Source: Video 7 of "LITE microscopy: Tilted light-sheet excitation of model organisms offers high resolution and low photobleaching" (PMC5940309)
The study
The authors build a microscope that lights the sample with a tilted light sheet while using high-NA, coverslip-based objectives, and test it on several fluorescent organisms.

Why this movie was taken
It is the long time-lapse test, on the filamentous fungus Ashbya gossypii, in which many nuclei share one cytoplasm. Cells express histone H4-EGFP, which marks nuclei (white). They were germinated in a microfluidic chamber and imaged at room temperature with a 60x 1.4-NA oil objective, 500 ms per exposure, 0.5 µm z-steps over 14 µm; images were deconvolved. Left: overview, scale bar 50 µm; the purple box marks part of one hypha. Right: that box rotated and enlarged, scale bar 5 µm; coloured circles mark nuclei the authors track, starting with the red one. The clock runs from 0 to 436 min, about 1 min per movie frame; the "frames" counter gives cumulative camera exposures (12644 at the end), apparently 29 z-planes per time point.

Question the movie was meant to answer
Can individual nuclei be followed over hours, how do they move, do they divide and when, and does their fluorescence or the cell's condition change during imaging?

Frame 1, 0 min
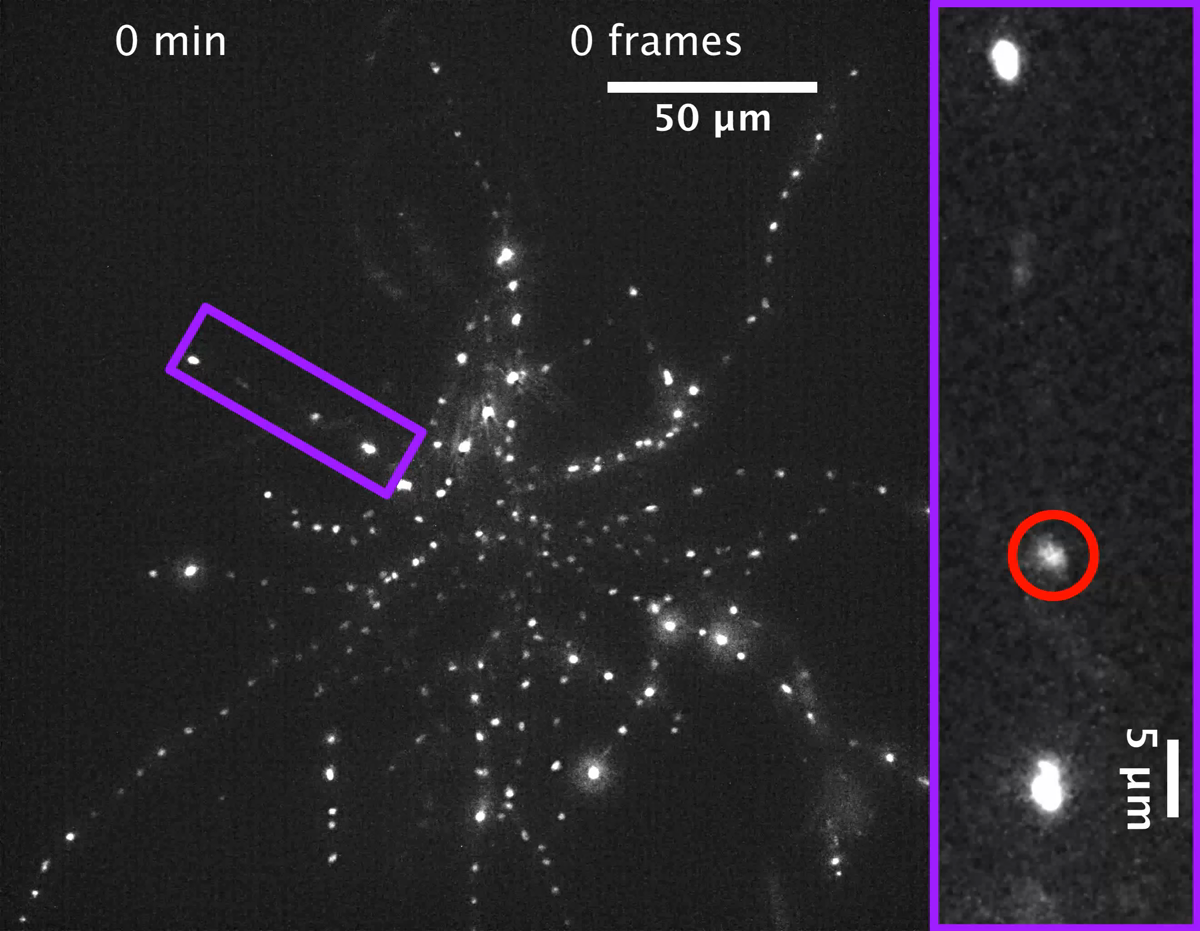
Ashbya gossypii grows as a mycelium, a branching network of hyphae in which many nuclei share one continuous cytoplasm. The young colony has already germinated and branched: nuclei carrying histone H4-EGFP lie like beads along unlabelled hyphae radiating from a crowded centre, often roughly 5–10 µm apart. Because H4 is built into chromatin, the label reports where the DNA is, not the hyphal walls or tips.

From other work, Ashbya hyphae extend at their tips, while microtubules, dynein and cytoplasmic flow move nuclei back and forth and sometimes past one another. Neighbouring nuclei divide out of step despite sharing cytoplasm, and mitosis is closed, with the nuclear envelope intact. The movie asks whether single nuclei can be followed through such movement and division for hours without losing label or harming the fungus.

In the boxed hypha, the circled nucleus is a dim, grainy body about 2 µm across. A brighter nucleus lies about 30 µm away on the side facing outward from the colony, with a faint one between them. Toward the colony centre, a bright two-lobed body could be two touching nuclei or one dividing; a single frame cannot decide. Brightness differences may reflect depth as well as histone content, so they do not yet reveal cell-cycle stage.

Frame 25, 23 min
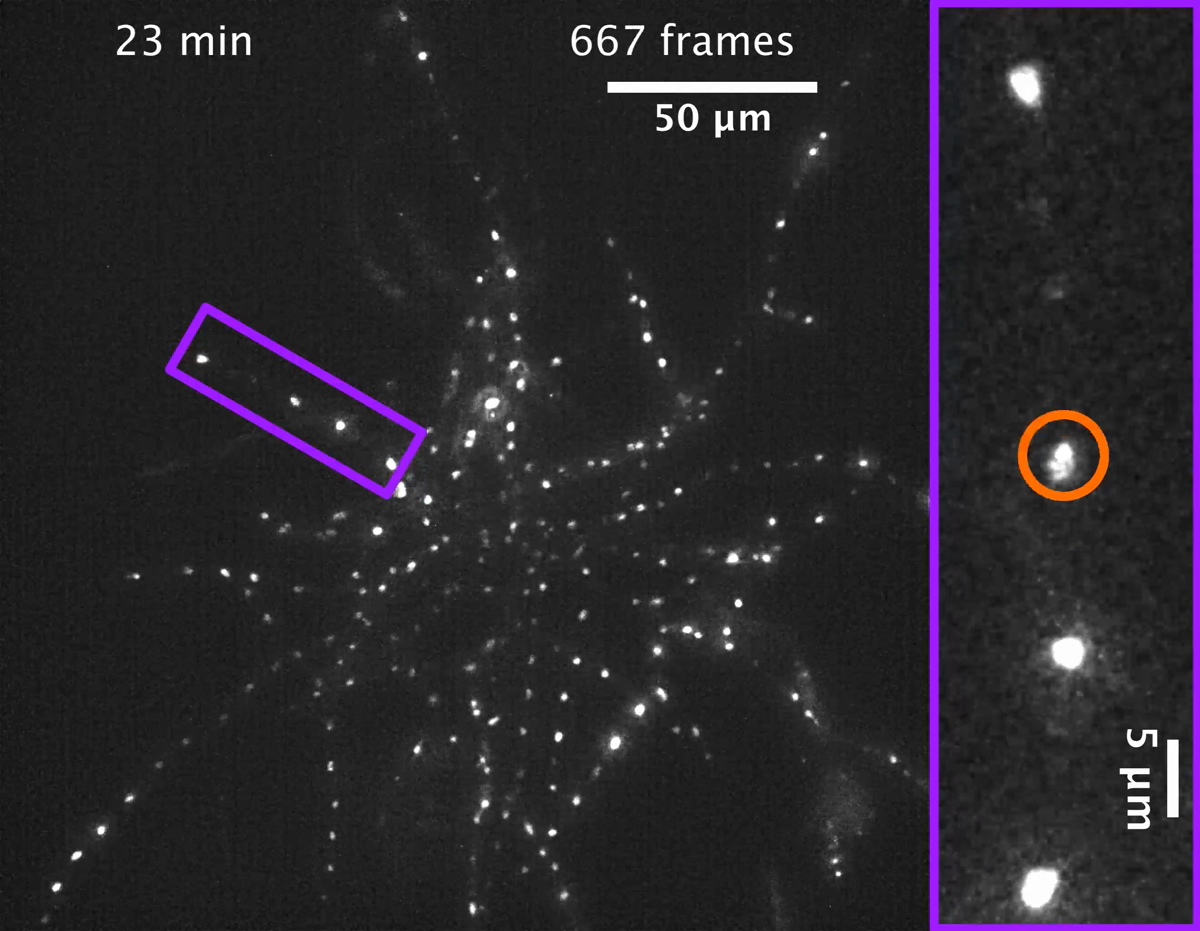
The tracked nucleus divides early in this interval. By 2–3 min its H4-EGFP is drawn out along the hypha, at 4 min two bodies lie about 3.5 µm apart, and by 7 min they are 6–7 µm apart. The authors follow the outer daughter. An elongating spindle inside the intact envelope probably separated the chromatin, with cytoplasmic microtubules or flow widening the gap.

The inner daughter continues about 5 µm toward the colony centre and brightens, so by about 12 min it is one of the two bright nuclei there. The two-lobed nucleus beyond it moves about 4 µm inward at the same time and need not have divided.

The tracked daughter is faint and nearly still until 15 min, shifts about 2.5 µm inward for 2–3 min, returns, and by 23 min is about 2.5 µm farther outward, bright and lobed. Its outer neighbour, a single body at 20 min, becomes two at 21 min, about 3 µm apart, then nearly 6 µm apart and dim by 23 min. This is probably a second division, nearly 20 min after the first, so neighbours here are out of step. Nuclei elsewhere keep rearranging along their hyphae after 667 exposures.

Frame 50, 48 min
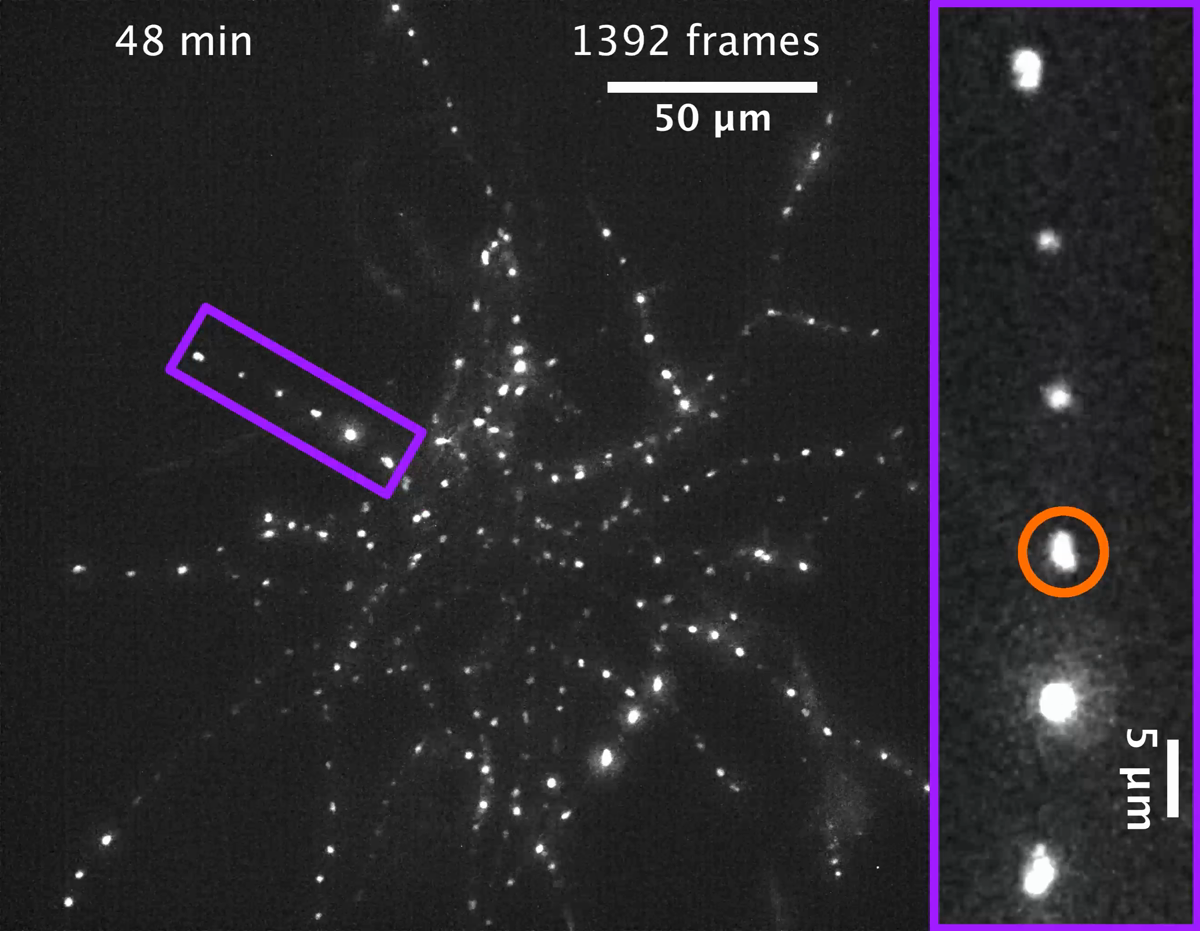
The nuclei in the boxed hypha spread into a more regular row through bidirectional transport. The tracked nucleus travels about 6 µm toward the colony centre in uneven steps, pausing from 27 to 36 min. Its bright inner neighbour, its sister, shuttles by 2–4.5 µm, so their gap shrinks to about 6–7 µm at 40 min and then reopens to nearly 10 µm.

The two bodies from the probable 21-min division, barely visible at 23 min, become clearer and end about 10 µm apart, which supports that division. Spacings that ranged from about 5 to 15 µm become about 10–11 µm throughout. Because the movements differ, uniform flow cannot explain this; microtubules probably push and pull neighbouring nuclei apart, as earlier Ashbya work suggests.

The tracked nucleus fades around 31–35 min and recovers by 48 min without visibly dividing. This reversibility argues against bleaching and fits depth changes. Elsewhere, leading nuclei advance roughly 13–16 µm outward in two hyphae, probably following growing tips, although unlabelled walls leave extension unproven.

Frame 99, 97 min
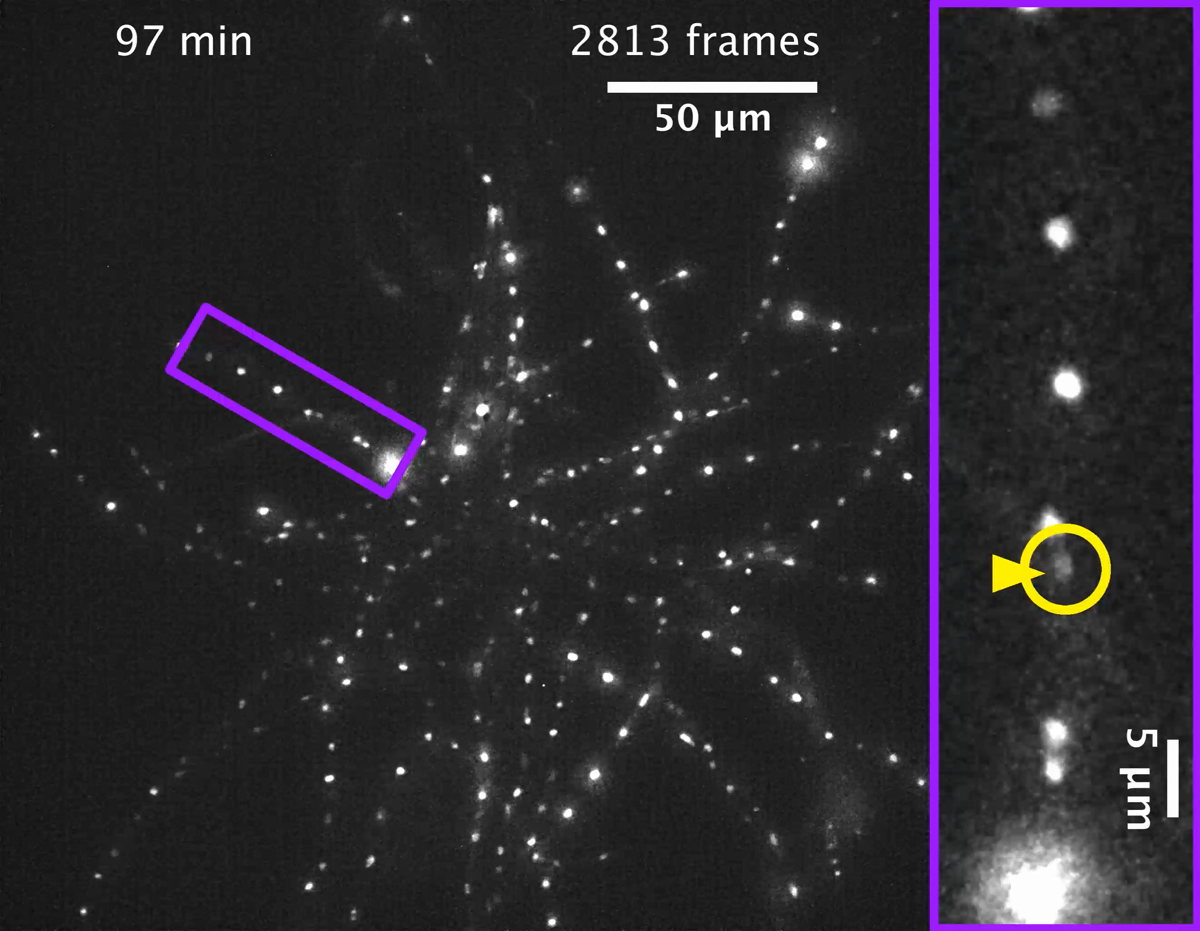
The tracked nucleus completes a nuclear cycle and divides again, about 93 min after its chromatin first separated. Its H4-EGFP is elongated along the hypha at times from 88 min and clearly drawn out by 96 min, and at 97 min there are two bodies about 3 µm apart. Anaphase spindle elongation probably separated them. The authors now follow the inner, fainter daughter; closed mitosis should share chromatin equally, so its dimness more likely reflects depth.

Its inner neighbour, the sister from the first division, is single at 96 min and also a pair about 2.5 µm apart at 97 min, perhaps a second division with shared timing. The next two nuclei outward stay single, so the whole row is not synchronised. Farther out, a bilobed nucleus at 56 min draws out with a thin bridge and becomes two bodies by 60 min, very probably another division.

Before dividing, the tracked nucleus swings widely: about 4 µm outward by 69 min, then 7 µm inward by 76 min. Its sister makes the same swing, about 4 µm outward and then 6 µm inward, while the nuclei outward of them hardly move, so the two share a local pull or flow. Mitosis after 2,000-plus exposures argues against light-induced cell-cycle arrest.

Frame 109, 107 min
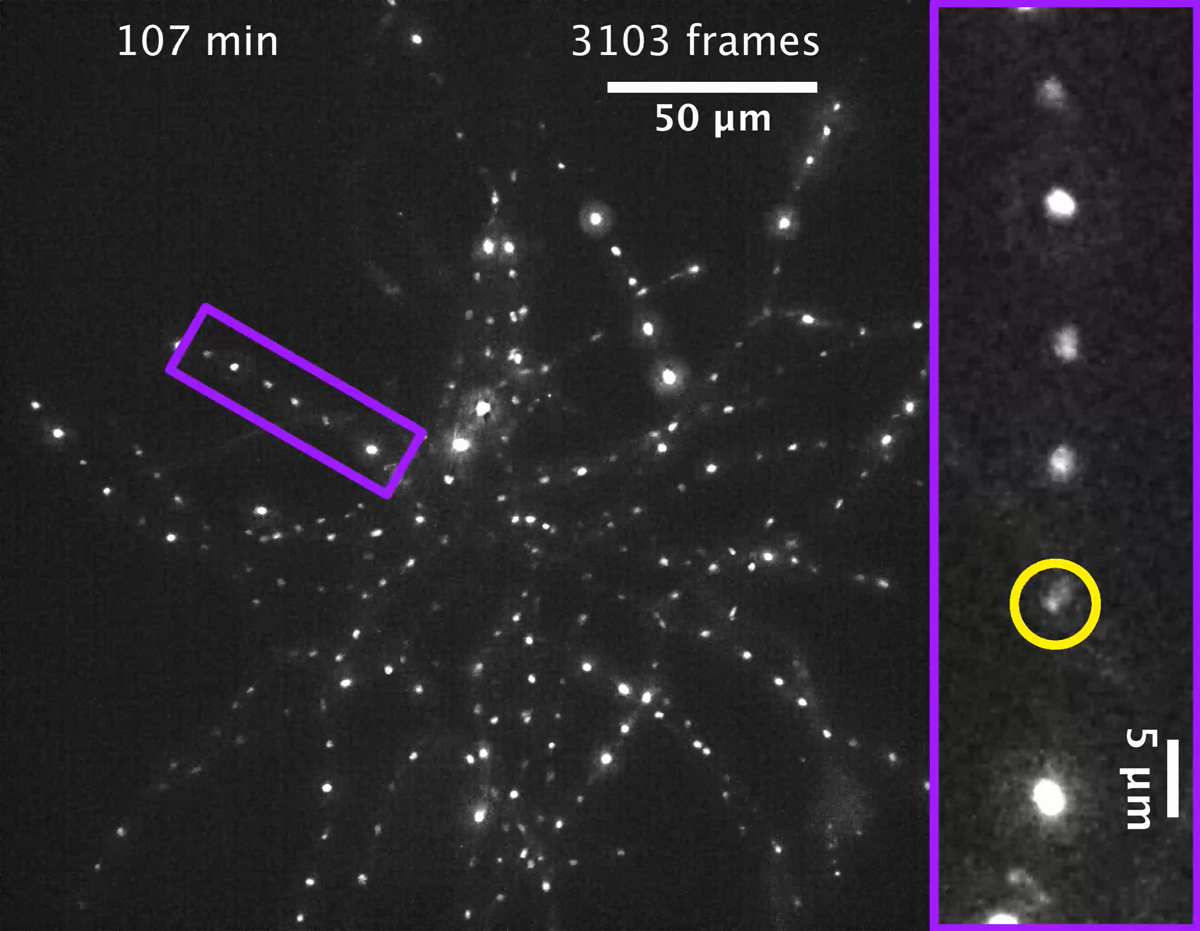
The two daughters of the 97-min division move apart, and their hypha makes room for the added nucleus. The sister gap widens from about 3 µm to 7 µm by 102 min and nearly 9 µm by 107 min. The outer sister and the three nuclei beyond it all end farther outward, by about 4, 2.5, 2 and 1 µm respectively. This graded shift spreads the row to about 7–9 µm spacing and is hard to explain by uniform flow; mutual repulsion through cytoplasmic microtubules is a plausible cause.

The tracked daughter itself shuttles: about 2.5 µm inward by 99 min, 3 µm back outward between 102 and 104 min, then 3 µm inward again by 107 min. These reversals suggest competing microtubule or dynein pulls, or local flow. Its brightness rises and falls repeatedly, again fitting depth changes.

The inner neighbour's "second division" now looks less certain: its two bodies never separate and appear as one by 107 min, so they may be two nuclei overlapping in projection.

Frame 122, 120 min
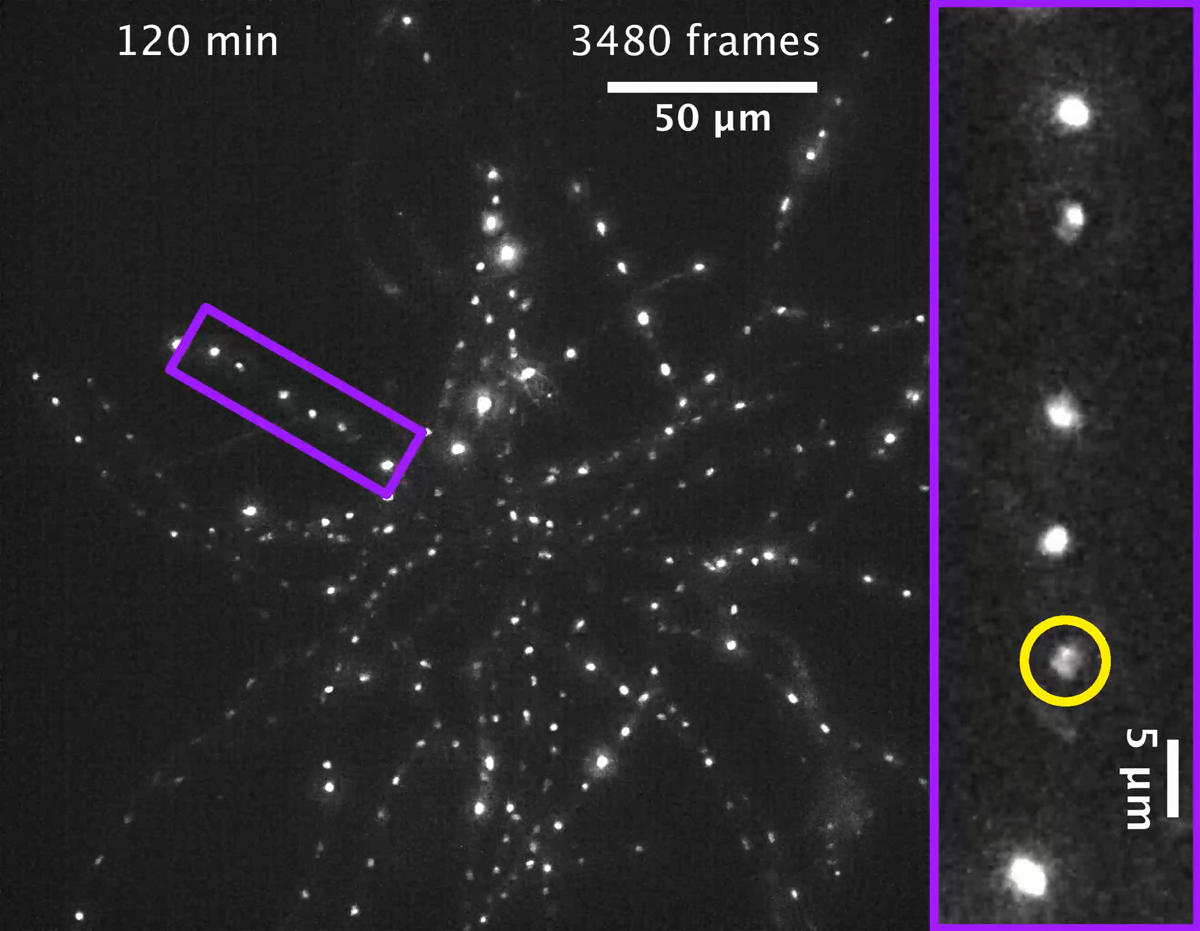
The inner part of the boxed row is now carried toward the colony centre. The tracked nucleus creeps about 4 µm inward, mostly after 113 min, while the three nuclei flanking it also end 4–5 µm farther inward. The two outermost move only about 1 µm, so a gap opens from roughly 9 to nearly 13 µm.

The shared direction suggests cytoplasmic flow, but the timing argues against flow alone. The third nucleus from the outer end first slips outward before reversing, and the inner neighbour moves slightly outward until 113 min, then covers about 5 µm inward in the last 4 min. Microtubule and dynein pulling on individual nuclei probably adds to any flow.

The tracked nucleus does not divide; its H4-EGFP brightens to about 113 min and then fades to a grainy body, again more like depth change than bleaching. The second nucleus from the outer end elongates by 113–116 min but never separates into two, so division there is unproven.

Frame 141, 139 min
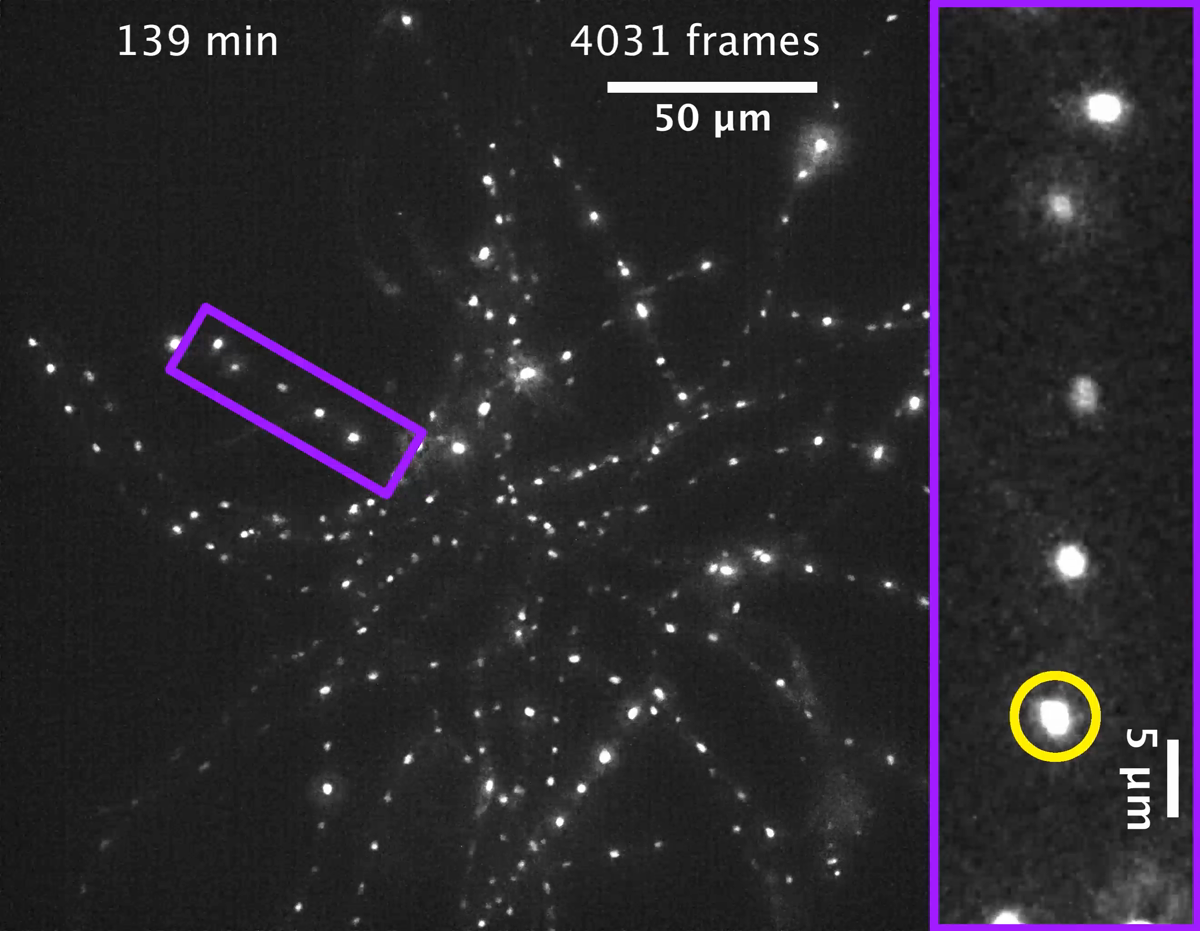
The boxed hypha keeps its nuclei in constant back-and-forth motion, and they now move in different directions. The tracked nucleus goes about 3 µm toward the colony centre between 123 and 126 min, most of it in the last minute, then mostly hovers there. Its outer neighbour reverses repeatedly: inward about 3.5 µm, out 2, in 2.5, out 3, then still. Their gap swings between about 4.5 and 10 µm. The outermost nucleus barely moves along the hypha, while the next two end by stepping about 2 µm outward. The independent reversals weaken flow as the main driver and favour microtubule and dynein forces on single nuclei, with repulsion possibly reopening the gap.

The tracked nucleus shows no division about 42 min after its last, consistent with interphase. It looks lobed at 133 min, dims, then is bright and single at 139 min, so focus or orientation is likelier than mitosis. A faint body lies just inward of it until about 125 min, and faint label lies just outward of the bright nucleus from 126 min. The tracked nucleus may have passed a dimmer one, or the two may have been exchanged in tracking, so its identity across that jump rests on the authors' labels.

